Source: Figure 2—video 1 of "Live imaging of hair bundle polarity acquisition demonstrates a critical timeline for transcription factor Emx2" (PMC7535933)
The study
The authors film GFP-labelled centrioles in explants of embryonic mouse utricle to follow how hair cells acquire hair bundle orientation, and test the role of the transcription factor Emx2. The mother centriole forms the base of the kinocilium, so centriole position is used as a proxy for bundle orientation.

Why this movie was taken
It is the basic description of nascent hair cells in the medial, Emx2-negative region, without ectopic Emx2. Two cells, Md HC1 and Md HC2, are included, probably one after the other with the clock restarting. Explants are Atoh1Cre; RosatdT/+; CAG:GFP-Centrin2, dissected at E13.5. Left panel: apical fluorescence view; green, GFP-Centrin2 (centrioles of all cells); magenta, tdTomato (hair cells). Right panel: reconstruction of the tracked cell; yellow sphere, mother centriole; red sphere, daughter centriole. White arrow points to the lateral side; A, anterior; M, medial. "Phase I" and "Phase II" are the authors' stage labels. Z-stacks every 10 min; clock in h:min, 00:00 to 40:50; playback 7 frames/s. Scale bar 3 µm.

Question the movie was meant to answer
How do the two centrioles move, relative to each other and to the cell, over the recording?

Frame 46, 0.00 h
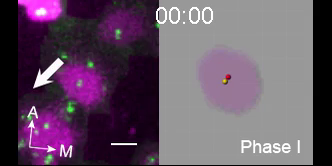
This is a nascent hair cell in the embryonic utricle, the balance organ that senses gravity and linear acceleration. Atoh1-Cre has switched on tdTomato in it, whereas the surrounding tdTomato-negative cells, probably supporting cells or progenitors, show only GFP-Centrin2 at their centrioles. The mother centriole becomes the basal body of the kinocilium, and the hair bundle later builds its staircase toward it, so where the mother settles sets the direction of mechanical sensitivity. From other work, planar polarity proteins, Gαi signalling and microtubules help place it. Medial utricular hair cells, which lack Emx2, normally end up with the kinocilium on the lateral side, and Emx2 reverses this in the lateral region. The movie asks what path both centrioles take to get there without Emx2.

At the start the cell has not yet visibly polarized: both centrioles lie close together, well under a micrometre apart, near the middle of its roughly 5 µm apical profile. The mother lies slightly lateral to the daughter, but one time point cannot show whether that is a stable bias. A neighbouring hair cell already has its two centrioles more than a micrometre apart, so neighbours differ in centriole arrangement, possibly because they are at different stages.

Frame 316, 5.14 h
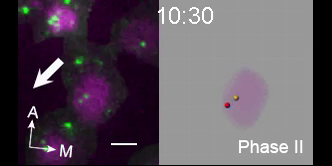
The hair cell leaves its wandering stage with the daughter centriole on the lateral side, so it gains its first clear polarity before the future kinocilium base has advanced far. For nearly 9 h (movie clock) the daughter shifts around the mother with no fixed direction: it lies lateral at 1:40, about 1.4 µm anterior-medial at 5:20, and lateral at 6:40, but that hold fails. Between 7:00 and 8:40 the two centrioles nearly merge and the daughter is mostly medial or anterior again. Only from about 8:50, as Phase II begins, does it stay lateral, near the cell edge by 10:30 with the mother just under 1 µm behind. The mother is central for the first 4 h, but by 7:00 it too sits about 0.5 µm lateral of centre, partly while the apex narrows. The mother's lateral lead at the start was therefore transient.

The long wandering suggests weak tethering between the centrioles. The later bias probably reflects microtubule-based pulling or capture at a polarized lateral cortex, acting most strongly on the daughter, though no cortical protein is labelled here. The neighbour's separated pair also closed briefly at 1:40 and reopened by 2:00, so spacing alone does not indicate stage.

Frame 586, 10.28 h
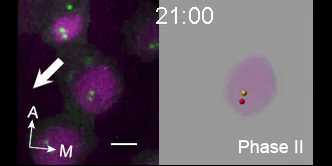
The future kinocilium base now follows the daughter centriole partway toward the lateral side of the hair cell. The daughter goes first, about 1.1 µm ahead of the mother at 13:00–15:40 and close to the lateral border. The mother, about 0.5 µm lateral of the cell's middle at 11:00–13:00, then advances to about 0.8 µm by 14:00–16:00 and about 1.0 µm by 18:00–21:00, while the spacing narrows to roughly 0.7 µm. It is still well short of the border. The daughter stays on the lateral side throughout, rocking slightly toward posterior by 21:00 without losing its lead.

Lead, then partial catch-up, fits a lateral pull acting first on the daughter, with the mother drawn later through a flexible link or by its own microtubules. The mother moves more slowly, perhaps because its larger microtubule array or membrane attachment holds it. These forces are guesses, because neither microtubules nor the cortex is labelled. The apical profile also widens and rounds, then partly shrinks, and the reconstructed outline briefly collapses near 12:00, so distance to the edge is less reliable than the mother's offset. That offset is similar whether judged from the reconstruction or from the tdTomato and GFP-Centrin2 signals.

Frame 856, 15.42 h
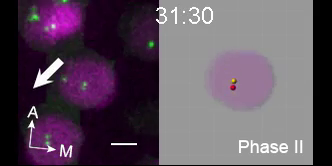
The mother centriole gives back about half of its lateral gain while the daughter holds the lateral side, so the hair cell's partial polarization is reversible. Until about 24:00 the mother stays roughly 1 µm lateral of the cell's middle, and the daughter draws in to about 0.4 µm from it at 23:50–24:50. The mother then eases back to about 0.55 µm by 26:00–28:00. The daughter leads again by 0.9–1 µm from 25:40 to 31:00, its own distance from centre hardly changed, and finally draws in to about 0.5 µm at 31:30, turned toward posterior.

The renewed wide spacing therefore comes largely from the mother's retreat, not from a fresh outward reach by the daughter. That suggests the mother was drawn laterally but not captured there, while the cue on the daughter persisted, probably through microtubules.

The apex enlarges gradually after 24:00, by about 15% between 28:00–30:00 and 30:00–32:00. Growth mainly on the lateral side could make up part of the mother's apparent retreat, but it does not by itself explain the pair closing up at 31:30.

The hair cell just anterior also expands its apex by 31:30, with its centriole pair still close together.

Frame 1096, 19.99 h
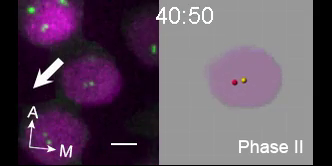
The hair cell reaches the end of its roughly 41 h recording with the daughter centriole still on the lateral side but the future kinocilium base back near the middle of the apex. The daughter leaves its posterior position and by 33:00 lies lateral of the mother, about 0.9 µm away. It then keeps to that side as the spacing closes below 0.5 µm around 34:00–35:00, reopens by 37:50, and ends near 0.75 µm. The mother slips from about 0.5 µm lateral of centre to less than 0.2 µm after 38:00, and the daughter moves inward too, staying well short of the border.

The daughter's direction is thus steadier than its distance, which fits a persistent lateral cue acting through fluctuating forces, probably microtubule-based, and a flexible link between the centrioles. Pairs in neighbouring hair cells also turn and change spacing, so this mobility is not peculiar to the tracked cell.

The mother's earlier advance did not become a final position. The cell is still in Phase II, so slow maturation would explain this, and continued growth of the apex or explant conditions could contribute.

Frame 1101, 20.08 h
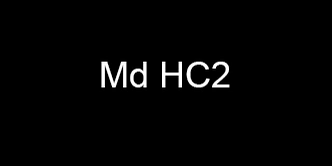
The first medial hair cell's record ends here, with its daughter centriole lateral of a mother that advanced partway, slipped back and never reached the border, and a title card introduces a second cell, Md HC2. No cell is visible, so nothing biological can be read from this moment, and whatever comes next belongs to a different hair cell, not a later stage of the first.

The second cell, also from the Emx2-negative medial region, tests which features of the first are general. If its daughter centriole also wanders around a more central mother and then leads toward the lateral side, that order is more likely a rule for medial hair cells. If its mother follows and holds its gain, the first cell's retreat was probably peculiar to that cell. If the mother again advances and slips, reversible positioning during Phase II, or a limit of the explant, becomes more likely.

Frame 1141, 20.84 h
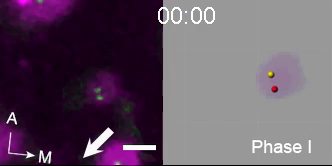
The second medial hair cell enters its record at what looks like an early stage, with the clock restarting at 00:00 in Phase I. Its apex is only about 2.5–3 µm across, smaller than the first cell's at its start, and its tdTomato is dimmer than in the hair cells around it. Atoh1-Cre has therefore probably acted recently here, though the focal plane could also weaken the signal.

The daughter centriole lies about 0.7 µm from the mother, mainly posterior and only partly lateral of it, near the cell edge. The mother sits modestly off-centre, so both centrioles occupy the lateral half. In the first cell the mother began slightly ahead laterally and lost that lead, so I would not read this starting arrangement as established polarity. In so small an apex, even short, undirected movements bring a centriole near the border. A real lateral cue should show as the daughter holding that side after wandering, and as the mother eventually following.

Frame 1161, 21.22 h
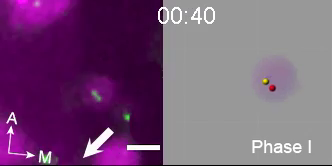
The daughter centriole gives up its small lateral lead in this second hair cell, so the pair's starting arrangement was not stable polarity. Over 40 min it swings around the mother from mainly posterior to posterior-medial, most of the turn coming in the first 20–30 min, while their spacing closes from about 0.7 to 0.5 µm. The pair now lies roughly across the lateral axis, with both centrioles similarly and modestly lateral of the cell's centre.

This resembles the first cell's early wandering and fits a daughter loosely linked to the mother, probably moved by fluctuating microtubule or actin forces without a dominant lateral pull yet. Tilt of the pair or small shape changes could add to so short a shift, but a turn progressing over successive time points is unlikely to be tracking noise alone. The tdTomato rise at 00:40 also covers the spaces between hair cells, so it reflects display or acquisition, not stronger Atoh1-Cre activity.

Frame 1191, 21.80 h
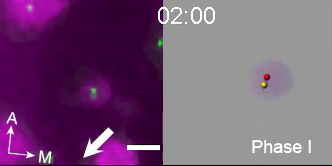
The daughter centriole keeps circling the mother without settling on a side, so this second hair cell has still not polarized at 02:00 in Phase I. The daughter swings from posterior-medial through posterior and reaches the lateral side by 01:20, but loses that position within 10 min. From 01:30 it lies on the medial-to-anterior side, and ends anterior. The spacing stays near half a micrometre, while the mother moves less and remains modestly lateral of centre.

The orbit around a steadier mother supports a flexible link and fluctuating cytoskeletal forces. The mother may be held by its own microtubules or by membrane attachment, neither of which is labelled here. Brief lateral contact without retention suggests that any lateral cue is still weak or not yet engaged.

The reversal between 01:20 and 01:30 is the least certain step: the two GFP-Centrin2 spots nearly merge then, so a tracking identity swap could mimic a half turn. The earlier, stepwise swing to the lateral side is better supported.

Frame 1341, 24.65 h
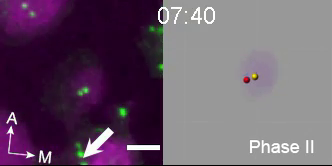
The second hair cell now acquires its first polarity in the same order as the first: the daughter centriole takes the lateral side while the mother, the future kinocilium base, stays behind. The two nearly merge around 02:40–03:50, then the daughter emerges on the lateral side by 04:10, at first close to 1 µm out. It rocks toward anterior at 04:40–04:50, returns by 05:10 as Phase II begins, and is about 0.8 µm out at 05:40. It keeps that side, with another brief anterior swing at 06:20, as spacing shrinks to 0.6 µm at 07:40. The mother meanwhile gives up the half-micrometre lateral offset it had at 02:00 and sits at the cell's middle from about 04:00, so it approaches the centre before any lateral advance.

Unlike the brief contact at 01:20, this side is held for over 3 h, so a lateral cue has probably engaged, perhaps through microtubules reaching a polarized cortex. That remains a guess, as does the daughter's identity after the near-merger, which rests on tracking. The daughter looks close to the reconstructed border, but faint GFP extends farther laterally, so cortical contact is unproven.

The anterior-lateral neighbour's pair separates to about 1 µm along a different axis, so separation alone does not confer lateral direction.

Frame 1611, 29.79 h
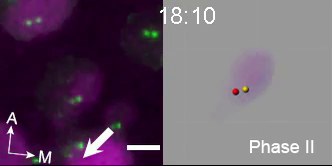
The future kinocilium base now follows the daughter centriole in this second hair cell, as the first cell's did. The daughter moves first, reaching out along the lateral direction until the pair spans about 1.1–1.2 µm at 11:40–12:20, from about 0.6 µm at 07:40. The mother, still at the middle of the apex until about 10:00, moves outward over 10:20–14:20 and closes most of the gap, to about 0.5 µm by 14:00. It then sits about 1 µm lateral of centre through 14:20–18:00, with the daughter only 0.4–0.6 µm ahead. By 18:10 the daughter again leads by roughly 0.6 µm and the mother has moved close to 1 µm, ending clearly nearer the lateral-posterior border, still in Phase II. The apical outline shifts less, so cell movement does not explain the whole advance.

Lead, then catch-up, fits a lateral pull acting first on the daughter, with the mother drawn later through their link or by its own microtubules; neither is labelled. Further GFP-Centrin2 spots lateral to the pair between 11:50 and 17:30 probably belong to an adjacent or underlying cell. They make daughter identity, and so its widest reach, less secure than the mother's advance.

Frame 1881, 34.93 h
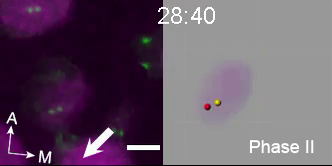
The second hair cell holds the lateral gain it made earlier but adds little to it: the future kinocilium base stays moderately lateral of centre, with the daughter centriole still leading. Both centrioles travel well over 1 µm through the tissue, but the apex moves with them, so this is mostly displacement of the whole cell.

Within the cell, the daughter swings around the lateral axis, more posterior at 21:40 and back by 23:30. The pair opens to about 0.8–0.9 µm, then closes to about 0.6 µm by 25:20 without a matching mother advance. Catch-up is therefore not automatic after each stretch; the daughter probably yields to fluctuating forces while the mother is held more firmly. The narrow apex broadens by 21:40, so border distance also reflects cell shape.

Extra GFP-Centrin2 spots come and go beside the pair, probably from adjacent or underlying cells, leaving daughter identity less certain at 20:00 and 23:30.

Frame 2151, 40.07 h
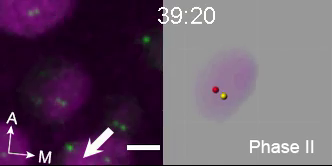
The second hair cell loosens its lateral polarity rather than completing it: the future kinocilium base slips partly back toward the middle of the apex, and the daughter centriole later gives up most of its lead. The mother eases from about 0.75 µm lateral of centre to about 0.5 µm around 29:30–31:00 and then stays near there, still ahead of where it sat before its advance. Up to 34:00 the daughter stays lateral, mostly 0.8–0.9 µm from the mother. The pair then closes to about 0.6 µm by 37:30 while the daughter swings anteriorly, and at 39:20 it lies nearly across the lateral axis, about as lateral as the mother.

The mother's catch-up is therefore only partly retained. The daughter again yields more than the mother, which fits a fluctuating lateral pull, probably microtubule-based, without firm capture. The apex broadens near 35:40 and then narrows, so small changes in the mother's position are uncertain, but the daughter's turn also shows in the GFP-Centrin2 signal. Still in Phase II, this cell resembles the first in advancing and then losing ground, which would suit reversible positioning in slowly maturing cells or an explant limit.

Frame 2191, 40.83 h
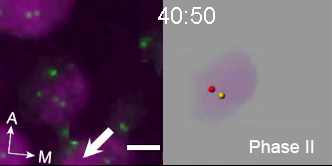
The second hair cell ends its recording still in Phase II, with its daughter centriole mobile and the future kinocilium base not at the lateral border. The daughter swings partly back toward lateral by 39:30, turns anteriorly again by 40:10, then moves out to about 1.1 µm from the mother at 40:30. By 40:50 it has drawn in to about 0.8 µm, nearly across the lateral axis. The mother keeps a modest lateral offset of about half a micrometre. Extra GFP-Centrin2 spots probably belong to underlying or adjacent cells, but only the pair shows at 40:30, so the wide spacing is credible.

Such quick outward and return movement fits brief pulling on the daughter, probably microtubule-based, against a compliant link. In both cells the daughter takes the lateral side first and leads, and the mother follows partway and then slips back, almost completely in the first cell and by roughly half in the second. Neither record shows the mother settling at the border, so whether that needs more time or is limited by the explant stays open.

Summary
Hair cells set their direction of mechanical sensitivity by where the mother centriole, the future kinocilium base, settles. Both Emx2-negative medial cells begin without stable polarity, with the daughter centriole shifting around the mother. In HC1 the daughter touches the lateral side at 1:40 and 6:40 but holds it only from about 8:50. In HC2 it circles the mother, touches the lateral side briefly at 01:20, then takes it by 04:10 and keeps it for hours. These holds begin close to the change from Phase I to Phase II.

In Phase II the daughter leads and the mother follows partway. HC1's mother moves from about 0.5 to 1.0 µm lateral of the cell's middle between 13:00 and 18:00, holds until about 24:00, then drifts back to less than 0.2 µm by the end. HC2's mother goes from the middle at 10:00 to about 1 µm lateral by 14:20, eases to about 0.75 µm by 20:00–29:00 and to about 0.5 µm after 30:00. HC2's daughter lies nearly across the lateral axis at 40:50. A lateral cue acting first on the daughter, through fluctuating forces and a flexible link, would explain this, but none of these components is labelled. In the study's companion recording of two other medial cells, nocodazole lets the pair fall back toward the centre, the daughter most, and washout restores the lateral position, so microtubules are needed to hold it.

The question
The daughter centriole first moves around the mother without a fixed direction, then takes the lateral side ahead of it and keeps mainly to that side, with spacing varying between near-merger and about 1.4 µm. The mother moves less, follows with a delay of hours, and later loses some or most of its gain.

The movie answers clearly for the order: wandering (HC1 to 8:40, HC2 to 03:50), daughter lateral first (HC1 8:50–13:00, HC2 04:10–12:00), then mother following (HC1 13:00–18:00, HC2 10:20–14:20). It answers only partly for the full path, because neither mother reaches the lateral border and both recordings end in Phase II. Only two cells are shown, and daughter identity is uncertain around near-mergers and HC2's extra spots.

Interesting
1. The daughter takes and holds the lateral side hours before the mother advances, so it may be pulled more, or the mother anchored more firmly. The order and mobility difference are well supported; the cause is a guess. Nocodazole acts on both centrioles in the companion recording, so it cannot tell these apart. Imaging microtubules and ninein, or laser-cutting between daughter and lateral cortex, could.

2. Both mothers advance about half to one micrometre and then slip back, so catch-up may need later stabilization, perhaps by membrane docking or cortical capture. My confidence is good for HC1, where the reconstruction and the fluorescence agree, and moderate for HC2, whose outline is faint and changes size. Longer recordings with a docking marker such as CEP164, plus a live Gαi or LGN reporter, would test it.

3. HC1's apex grows gradually after 24:00 while its mother loses lateral ground, and its anterior neighbour's apex also expands by 31:30. Growth of the lateral part of the apex could leave the mother relatively more central. My confidence is low, because focus or reconstruction thresholds could contribute. A junction marker such as ZO-1, with laser cuts or myosin inhibition, would show whether expansion is real and shifts the centrioles.

